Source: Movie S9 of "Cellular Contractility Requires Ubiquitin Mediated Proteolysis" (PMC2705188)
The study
The authors film cultured cells treated with nocodazole, which depolymerises microtubules, and test which cellular pathways affect the cells' contractile behaviour.

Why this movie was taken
It compares hamster E36-wt cells with E36-ts41 cells, whose neddylation pathway (attachment of the ubiquitin-like protein Nedd8) is temperature sensitive: 34°C is permissive, 39.5°C restrictive. Greyscale transmitted-light time-lapse (apparently phase contrast), no fluorescent marker. The caption lists successive clips: A, wt, 39.5°C, no nocodazole; B, wt, 39.5°C, nocodazole; C, ts41, 34°C, nocodazole; D, ts41, no nocodazole mentioned, 34°C for about 15 h after the cell marked by an arrow divides, then 39.5°C for 11 h; E, ts41, nocodazole added and shifted to 39.5°C at the start, arrow on one cell; F, trypsin-detached wt (left) and ts41 (right) plated on glass, nocodazole and 39.5°C from the start. The first usable frame is in clip C, the last in F; whether A and B are visible is unsure. Minutes are printed separately for each clip, so the clock does not run continuously through the file. No scale given.

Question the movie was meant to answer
How do cell shape, surface activity and attachment behave over time in each cell line, temperature and treatment?

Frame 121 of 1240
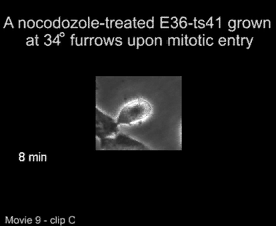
This hamster ts41 cell carries the actin-myosin cortex, the contractile layer under the membrane that sets its shape, along with adhesions that hold it flat. Microtubules normally temper that contractility. In other cells, nocodazole releases the activator GEF-H1 from microtubules, which switches on RhoA and rounds many cells within half an hour [PMC7399486]; it also blocks spindle assembly, so cells entering mitosis arrest there. Neddylation activates cullin-RING ubiquitin ligases, which degrade many regulators, in other cells including RhoA itself. Shifting ts41 to 39.5°C should disable that pathway and show whether contraction is restrained by it or depends on it. At 34°C, as here, the pathway should work, so this clip is the permissive control.

At 8 min the cell is drawing in and thickening: its outer end is rounded, with the bright phase halo of a tall cell, while its other end tapers to a narrow contact with neighbours that remain flat and dark. It is therefore partly rounded but still anchored. The on-screen title places this at mitotic entry, which fits, because mitotic cells loosen adhesions and stiffen their cortex. The frame alone cannot separate this from interphase retraction, as chromosomes are not resolved. The cell shows no clear furrow or large blebs yet; the narrow neck is probably remaining attachment rather than a constriction.

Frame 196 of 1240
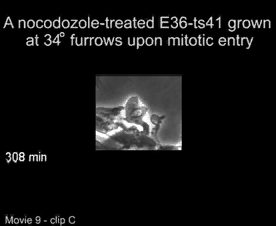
The ts41 cell completes mitotic rounding, then loses its even cortical tension and keeps reshaping without stopping. It is a bright-haloed sphere from 32 to 80 min, supporting the reading that its earlier neck was residual attachment rather than a furrow. It lengthens by 104 min and is nearly round again at 116 min. From 176 min its base blebs and narrows into a stalk while cytoplasm is driven to the other end, and by 200 to 224 min a bright round lobe sits at the tip of a thin, knobbly stretch. This looks like contraction concentrated in one zone of the cortex, with blebs where membrane bulges from it. With neddylation permissive, the machinery for such local contraction is evidently available.

By 248 min the tip lobe has emptied, and at 260 to 272 min the cell is a low, dark, angular sheet with small knobs, so part of it has reattached. A haloed lobe rises from it at 284 min, it is a compact dark body at 296 min, and pale lobes bulge at 308 min. Shape changes at every 12-min step argue for a live, still contracting cell rather than stable respreading or simple apoptotic breakdown. Slippage out of mitosis remains possible, and overlap with neighbours makes it uncertain which pieces belong to this cell.

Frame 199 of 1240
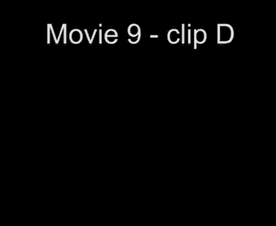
No cells are visible now: clip C has ended and clip D's title card is showing, so nothing new can be said about contraction or survival. The permissive ts41 cell was last seen at 308 min still bulging lobes from a partly reattached body, leaving its fate open. The authors' title calls its behaviour furrowing upon mitotic entry, so mitotic slippage should stay only one possibility, since Cdk1 activity and chromosomes cannot be seen.

Clip D changes the test. Its caption mentions no nocodazole, so microtubules are presumably intact, and the marked cell divides and spends about 15 h at 34°C before neddylation is disabled. In human cancer cells, blocking Nedd8 activation stabilises the replication factor Cdt1, and cells re-replicate DNA and arrest in S and G2/M [PMC7055543]; ts41 may arrest before mitosis at the restrictive temperature for a similar reason. Any contraction after the shift would suggest that losing neddylation can drive it without microtubule loss or mitotic entry.

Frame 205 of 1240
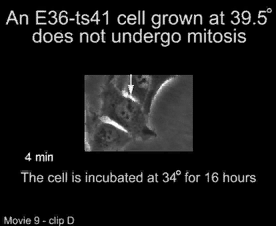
The marked ts41 cell begins clip D in interphase and firmly spread, so its cortical contraction is low enough for its adhesions to hold it flat. At 4 min, the cell that the arrow appears to mark has a broad, dark body and a pale oval nucleus with dark spots, probably nucleoli. Those spots and the intact nuclear outline argue against mitosis, when nucleoli disassemble and cells round up. The bright wedges lie along its borders with neighbours and are probably phase halos at gaps or thick margins rather than rounded cells.

This is the baseline at 34°C, with neddylation working and microtubules presumably intact. The printed 16 h at 34°C roughly matches the caption's 15 h. The title says the cell will not undergo mitosis at 39.5°C, but nothing here tests that yet. A division at 34°C would show that this cell can cycle, making a later failure easier to attribute to the shift.

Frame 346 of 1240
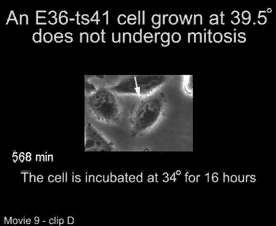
The marked ts41 cell divides normally within the first hour at 34°C, showing that with neddylation permissive and microtubules presumably intact it can round, furrow and respread in order. It is still flat at 16 min, has drawn into a disc by 28 min and is a tall, bright-haloed sphere at 40 min. At 52 min two daughters lie side by side, and by 64 to 100 min both have flattened, separated by the straight bright boundary between them. Contraction here is brief and confined to mitosis, unlike the hours of wandering lobes in clip C.

The arrow then follows one daughter, which returns to interphase: it spreads, with dark, probably actin-rich ruffles at its free edge, lengthens by 280 min and extends a broad, thin lamella toward open space at 376 min. By 568 min it is more compact, with a halo along its outer edge suggesting a thicker margin, yet it remains attached and shows no blebs or sustained constriction. Its sister stays spread close by. Adhesion and protrusion therefore balance contraction again. Bright, rounded cells at two edges of the view around 460 to 472 min may be mitotic, but are mostly out of view.

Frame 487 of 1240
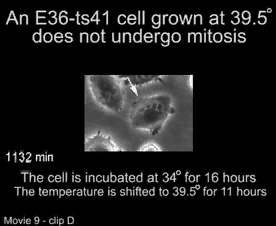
The marked ts41 daughter has now lost its permissive temperature, yet it still behaves as a spread interphase cell. Before the shift it keeps cycling between protrusion and retraction: from about 736 min it fans a thin lamella into open space, with dark patches at the rim that are probably actin ruffles, and by 952 min the lamella has drawn back. Its sister is more compact, with a stronger halo, but also stays attached.

The 39.5°C caption appears at 952 min, about 15 hours after the division, as the caption promised. At 1132 min, three hours later, the cell remains flat, with small dark ruffles at two corners and a taut, inward-bowed edge between them, suggesting tension between adhesions. It shows no rounding, furrow or sustained blebbing, so losing neddylation has not visibly driven contraction so far. Inactivation and substrate build-up may need longer. The cell has gone some 18 hours since its birth without dividing again, most of them at 34°C, so the absence of mitosis cannot yet be credited to the shift.

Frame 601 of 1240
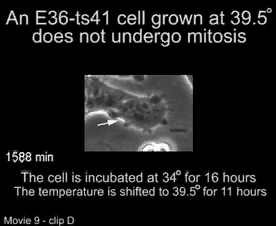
The marked ts41 cell stays in interphase through about 10.5 hours at 39.5°C, remaining spread and motile instead of rounding up to divide. From 1132 to 1360 min it holds a polygonal outline with dark, probably actin-rich ruffles at its corners, while its sister leaves the view near 1200 min. It moves toward its neighbours by 1432 min, shows a narrow dark projection at 1516 min, and by 1588 min lies flat against a neighbour with a weaker halo. Actin protrusion and adhesion are therefore still working.

The cell shows no furrow or large blebs and has gone more than 25 hours since its own birth without a second division, which fits the title and a cell cycle stalled before mitosis, probably through persistent cullin-RING substrates; re-replication cannot be seen. Without nocodazole, losing neddylation has not produced the violent contraction seen in clip C, so it does not seem sufficient here with microtubules presumably intact. Heat alone is a weaker explanation, because a wild-type cell in clip A rounded, cleaved and respread at 39.5°C within about an hour, though one cell of each line is thin evidence. A poorly attached neighbour at the edge turns ragged at 1216 and 1312 min and bilobed at 1588 min, so it is probably blebbing on and off rather than dividing.

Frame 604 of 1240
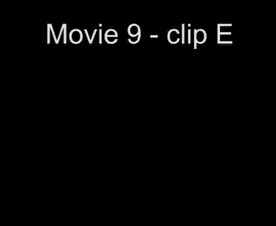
The clip D cells are gone and clip E's title card is up, so this frame adds nothing about contraction. The marked ts41 cell was last seen at 1588 min, spread and in interphase, so its fate beyond about 10.5 hours at 39.5°C is unknown.

Clip E combines the two conditions seen separately so far, with nocodazole and the shift to 39.5°C both starting at time zero. The two should act at different speeds: in other cells, microtubule loss frees GEF-H1 within minutes to an hour, whereas cullin-RING substrates need hours to build up as Nedd8 conjugation fails. Early contraction would therefore point mainly to nocodazole, and later contraction could involve lost neddylation. Furrowing or blebbing in a cell that never rounds for mitosis would suggest contraction without mitotic entry. A cell already in G2 at the shift might still enter mitosis, so any rounding has to be watched first.

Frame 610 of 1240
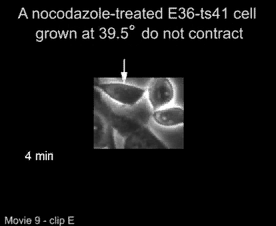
The marked ts41 cell starts clip E spread and anchored. It is dark and lens-shaped with smooth edges, and it draws out to points at both ends, where adhesions probably hold it against cortical tension. It shows no blebs, furrow or mitotic rounding. Two neighbours are more compact and oval with strong halos, so they are probably thicker, but they are not the bright spheres of clip C. At 4 min this is essentially a baseline: nocodazole may only have begun to dismantle microtubules, and Nedd8 conjugation has had little time to fail.

The authors' title says such cells do not contract, so of the two possibilities set out earlier their claim is that contraction needs the pathway. In other cells, blocking Nedd8 activation first stabilises and activates RhoA and only on prolonged block destabilises it [PMC11475522], so a lag before quieting would not be surprising. Neddylation could support contractility in this way, or its loss could simply stop cells reaching mitosis, where clip C's furrowing was placed. Continued spreading here would fit either explanation.

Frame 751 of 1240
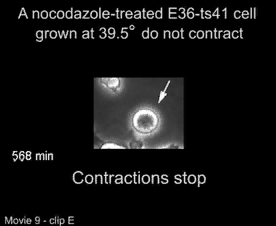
The marked ts41 cell contracts early, then settles into an even, rounded state. One neighbour rounds up by 28 min, and the marked cell, still lens-shaped beside it at 40 min, is probably the second round body present from 52 min. From 88 to 136 min it keeps changing: a small bright sphere with paler material beside it, then an oval, then a small sphere with a flat dark stretch. Cytoplasm is probably squeezed into one lobe and flows back. Rounding within an hour suits nocodazole releasing RhoA-myosin activity before neddylation fails, though entry into mitosis cannot be excluded.

From 148 min the cell is rounder and distorts less: it is oval at 304 min, notched at 364 min and carries a dark flat strip at 472 to 484 min. From 496 min it is a smooth sphere, and the caption that contractions stop appears at 508 min. Roundness suggests that any remaining tension is no longer concentrated locally, as if sustaining that asymmetry needs neddylation. Mitotic arrest by itself is a poor explanation, because in the study's Movie S4 a nocodazole-treated mitotic mouse cell throws out lobes for hours, whereas in Movie S8 one lacking ubiquitination stays round.

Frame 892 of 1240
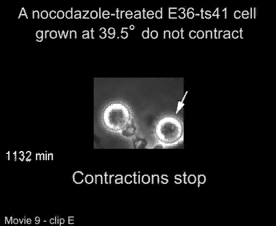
The marked ts41 cell holds an even, round cortex for more than nine hours after the 568-min sphere, which strengthens the claim that its contractions have stopped. From 568 to 1132 min it stays a bright-haloed sphere of much the same size, with no sustained lobe, furrow or large bleb, even when other cells press against it near 650 to 700 min. It shifts position without spreading, so its adhesions are probably weak. Myosin tension may be spread uniformly or simply low, since a poorly attached cell rounds either way.

An arriving neighbour quiets later. It is spindle-shaped around 700 min and then trails a thin stalk whose end swells and shrinks until about 960 min, before becoming nearly spherical by 988 min. That fits neddylation being needed to keep cortical contraction asymmetric. A small granular body, already touching this neighbour from about 724 min, then moves around its rounded margin, always in the same direction and about once an hour.

Mitotic arrest with normal proteolysis seems a weak explanation: in the study's Movie S8 a nocodazole-treated mouse cell at the permissive temperature lobes and then flattens after about seven hours. Chromosomes are unresolved here. The persistent halo argues against lysis, though declining health and brief contractions between sampled times remain possible.

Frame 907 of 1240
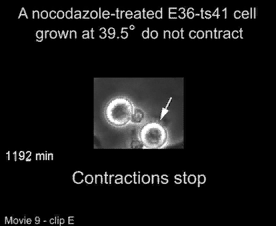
The marked ts41 cell keeps an evenly rounded cortex through about 20 hours of nocodazole and 39.5°C. From 1132 to 1192 min it shows no furrow, lobe or respreading, yet it drifts toward its neighbour, so adhesion is probably still weak. This extends the evidence that sustained local contraction has stopped.

The neighbour also stays spherical, and the small granular body makes one more trip nearly all the way around its margin within the hour, passing beneath it, up the far side, over the top and down toward the marked cell. It follows the same direction and pace as its earlier circuits. Because this body keeps a similar size and texture and has been attached since well before the neighbour rounded, it is probably a fragment or small cell carried by a rotating, loosely attached cell, or crawling over it, rather than a renewed contractile lobe. A bleb circulating around the cortex, known from other rounded cells, is less likely at an hour per turn. The neighbour is therefore quiet in shape, but not in motion or surface activity.

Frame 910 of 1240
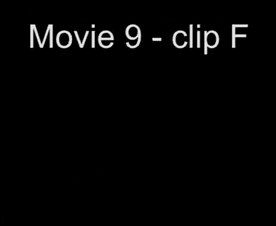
No cells are in view: clip E has ended on the marked ts41 cell still evenly round at 1192 min, and clip F's title card is up, so nothing new is shown about contraction or about whether that cell could respread or recover.

Clip F adds a long, side-by-side comparison that clip E lacked. A wild-type cell in clip B did split into lobes and later spread under the same heat and drug, but that clip lasts only about four hours, shorter than the time clip E's cell took to quiet. Wild-type and ts41 cells, detached with trypsin and replated on glass, now get nocodazole and 39.5°C together from time zero, so the pathway is the main intended difference. Both lines should start round with few adhesions, which removes spread shape as a starting difference. If wild-type cells keep throwing out lobes while ts41 cells quiet after some hours, simple heat arrest becomes a weak explanation and neddylation a stronger one. If both quiet, heat or nocodazole toxicity would suffice. Early activity in both would fit my guess that existing Nedd8 conjugates take time to run down. Cell-cycle stage still will not be controlled.

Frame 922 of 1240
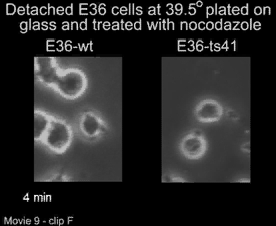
Both lines begin clip F rounded and barely attached: trypsin has cleaved their surface adhesion proteins, so cortical tension pulls the cells toward spheres with little adhesion opposing it. At 4 min the two central ts41 cells are compact and nearly round, with only small granular bodies beside them. The wild-type cells are less even: one round body narrows into ragged material at the edge of view, two others press together, and a smaller cell carries a rough projection on one side.

The wild-type neck resembles the lobes of earlier clips, but a single time point cannot separate contraction from incompletely dispersed cells sticking together. Nor should this early difference be credited to neddylation, because Nedd8-dependent substrates have had only minutes at 39.5°C to build up, and nocodazole has barely begun to act. My expectation that both lines would start alike therefore holds only roughly; the useful test is how each cell's own shape changes from here.

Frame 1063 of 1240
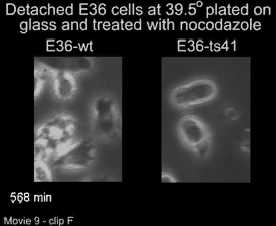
Both lines contract within the first half hour, so loss of microtubules acts on each before neddylation could fail. A ts41 cell is pinched in the middle at 28 min, and both central ts41 cells carry lobes or necks between 100 and 172 min, rounding up in between. Wild-type cells push out small knobs at 16 to 28 min and become ragged and bubbly. In the study's Movie S3 replated mouse cells with nocodazole likewise constrict while untreated ones flatten.

The lines then separate chiefly in attachment. The small wild-type cell lengthens early, lies flat and dark by 280 to 292 min, and remains low at 568 min, so heat plus nocodazole delays but does not prevent spreading. Other wild-type cells stay ragged; the bright, bubbly cluster at 568 min could be vigorous cortical contraction or dying cells.

Both central ts41 cells keep their halos and change form repeatedly. The lower one bears a necked lobe at 292 min, is oval at 376 min and carries a small lobe at 568 min; the upper one shows a lobe at 472 min and is rod-shaped at 568 min. Local contraction therefore persists past nine hours, so my clip E timing for quieting does not hold for every cell. Nedd8 conjugates may run down at different rates. Poor ts41 spreading could reflect high RhoA early in the block or weak adhesion.

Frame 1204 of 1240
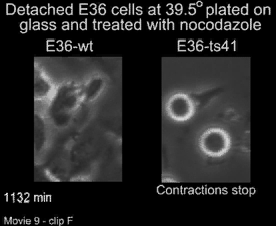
The ts41 cells now lose local contraction one at a time, while wild-type cells under the same heat and nocodazole keep reshaping and spreading. The lower ts41 cell has a last strong episode: oval at 760 min, it is necked at 772 to 784 min and breaks into ragged lobes at 796 to 832 min, then within a few steps becomes an almost smooth sphere, from about 844 to 868 min. The upper one quiets later: it is pinched into a dumbbell at 664 min, carries a lobe or a smaller second body through 844, 940 and 1036 min, and is spherical from about 1050 min; the caption that contractions stop appears at 1072 min. Staggered quieting fits gradual loss of neddylation better than an acute effect of the drug. The upper cell still has a dark, tapering extension at 1132 min, probably a thin actin-based protrusion or adhesive tail, so protrusion may persist without cortical lobing.

The wild-type bubbly cluster I thought might be dying gives way to dark, spiky, attached cells by 664 min, favouring reversible blebbing. A wild-type cell is necked at 664 min, rectangular at 940 min, and its neighbours lie flat by 1036 min. Heat plus nocodazole alone therefore does not impose the smooth, round state, although differences between the lines beyond neddylation remain possible.

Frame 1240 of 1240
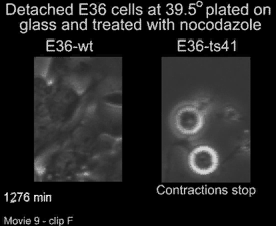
The two ts41 cells keep a smooth, even cortex to the end of the clip, more than three hours after the contractions-stop caption appeared at 1072 min, while wild-type cells still retract and respread. Neither ts41 cell forms a lobe or furrow. The upper one swings about a cell's width sideways by 1144 to 1156 min and back by 1180, its dark extension shifting and reappearing with it. That extension is therefore better read as an adhesive tether or flat remnant than the active protrusion I suggested. From 1216 min, pale, wrinkled material sits beside this cell, perhaps membrane or debris, so some surface activity may remain.

Wild-type cells thicken at their margins at 1180 and again at 1228 min, then lie flat and crowded by 1276, showing that contraction and adhesion can still alternate under the same heat and drug. Together with the lobed wild-type cell of clip B, clips E and F support neddylation being needed to sustain contraction. In the study's Movie S10 a ts41 cell given active RhoA goes on lobing beside a round control, which places the need upstream of RhoA and argues against failing health as the whole cause. Failed adhesion or other line differences remain possible without a downshift to 34°C.

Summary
An actin-myosin cortex pulls these cells round, while adhesions and actin protrusion spread them. In other cells, microtubule loss activates RhoA [PMC7399486]. At 39.5°C a wild-type cell divides normally (clip A), and with nocodazole one rounds, splits into lobes from 76 min and is low and spiky by 220 min (clip B). In clip C, a nocodazole-treated ts41 cell at 34°C rounds by 32 min, forms a stalk and lobe at 176 to 224 min and keeps reshaping to 308 min. In clip D, with no nocodazole mentioned, a ts41 cell divides at 28 to 52 min at 34°C; its marked daughter stays spread and motile through about 10.5 hours at 39.5°C, without a second mitosis. In clip E, nocodazole and 39.5°C together give rounding by about 52 min and early shape changes, then a smooth sphere from about 496 to 1192 min. In clip F, both lines contract within half an hour of replating; wild-type cells spread and keep retracting and respreading to 1276 min, while the two central ts41 cells stay poorly attached, lobe for hours, then become spheres by about 844 to 868 and 1050 min. Neddylation therefore seems needed to sustain localized contraction rather than to start it. Movie S10, where active RhoA restores lobing in a ts41 cell, places it upstream of RhoA. Roundness alone cannot show whether residual tension is high or low.

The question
The movie answers largely. Heat alone does not block division or contraction in wild type (clips A and B, frames 7–112). A ts41 cell without nocodazole divides at 34°C (frames 205–229) and is then flat, ruffling and motile at 39.5°C (frames 442–601). With nocodazole, ts41 cells form lobes at 34°C (frames 163–196); at 39.5°C they contract early, then become round and weakly attached (frames 610–907). Clip F is the clearest comparison: under matched heat and drug, wild-type cells spread and keep changing shape while ts41 cells lose lobes and stay round (frames 922–1240). Mitotic arrest alone is unlikely to give the sphere, since nocodazole-arrested cells in Movie S4 lobe for hours. Few cells, no return to 34°C and unmeasured neddylation leave failed adhesion and line differences open.

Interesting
1. Individual ts41 cells quiet hours apart (about 496 min in clip E, 844 to 868 and 1050 min in clip F), and the lower clip F cell does so straight after a violent ragged episode at 772 to 832 min. In other cells, Nedd8 inhibition first activates RhoA and later destabilises it [PMC11475522], which could give such a lag. I am fairly sure of the stagger, unsure of its cause. Test with a RhoA activity reporter, a cell-cycle reporter and the Nedd8-pathway inhibitor MLN4924 in wild-type cells.

2. The central ts41 cells in clip F fail to spread even while still lobing, so an adhesion defect may precede the loss of contraction. Confidence is moderate; plating differences could contribute. Image paxillin and RhoA activity, vary the coating, and try ROCK inhibition and a return to 34°C.

3. In clip E a granular body circles a spherical neighbour in one direction about once an hour, for roughly three turns between 988 and 1192 min. It was attached before the neighbour rounded, so the cell may be rotating with a fragment, or a small cell may be crawling around it; a circulating bleb is less likely. Confidence in the movement is good, in the mechanism low. Membrane and actin reporters with surface beads would separate these.

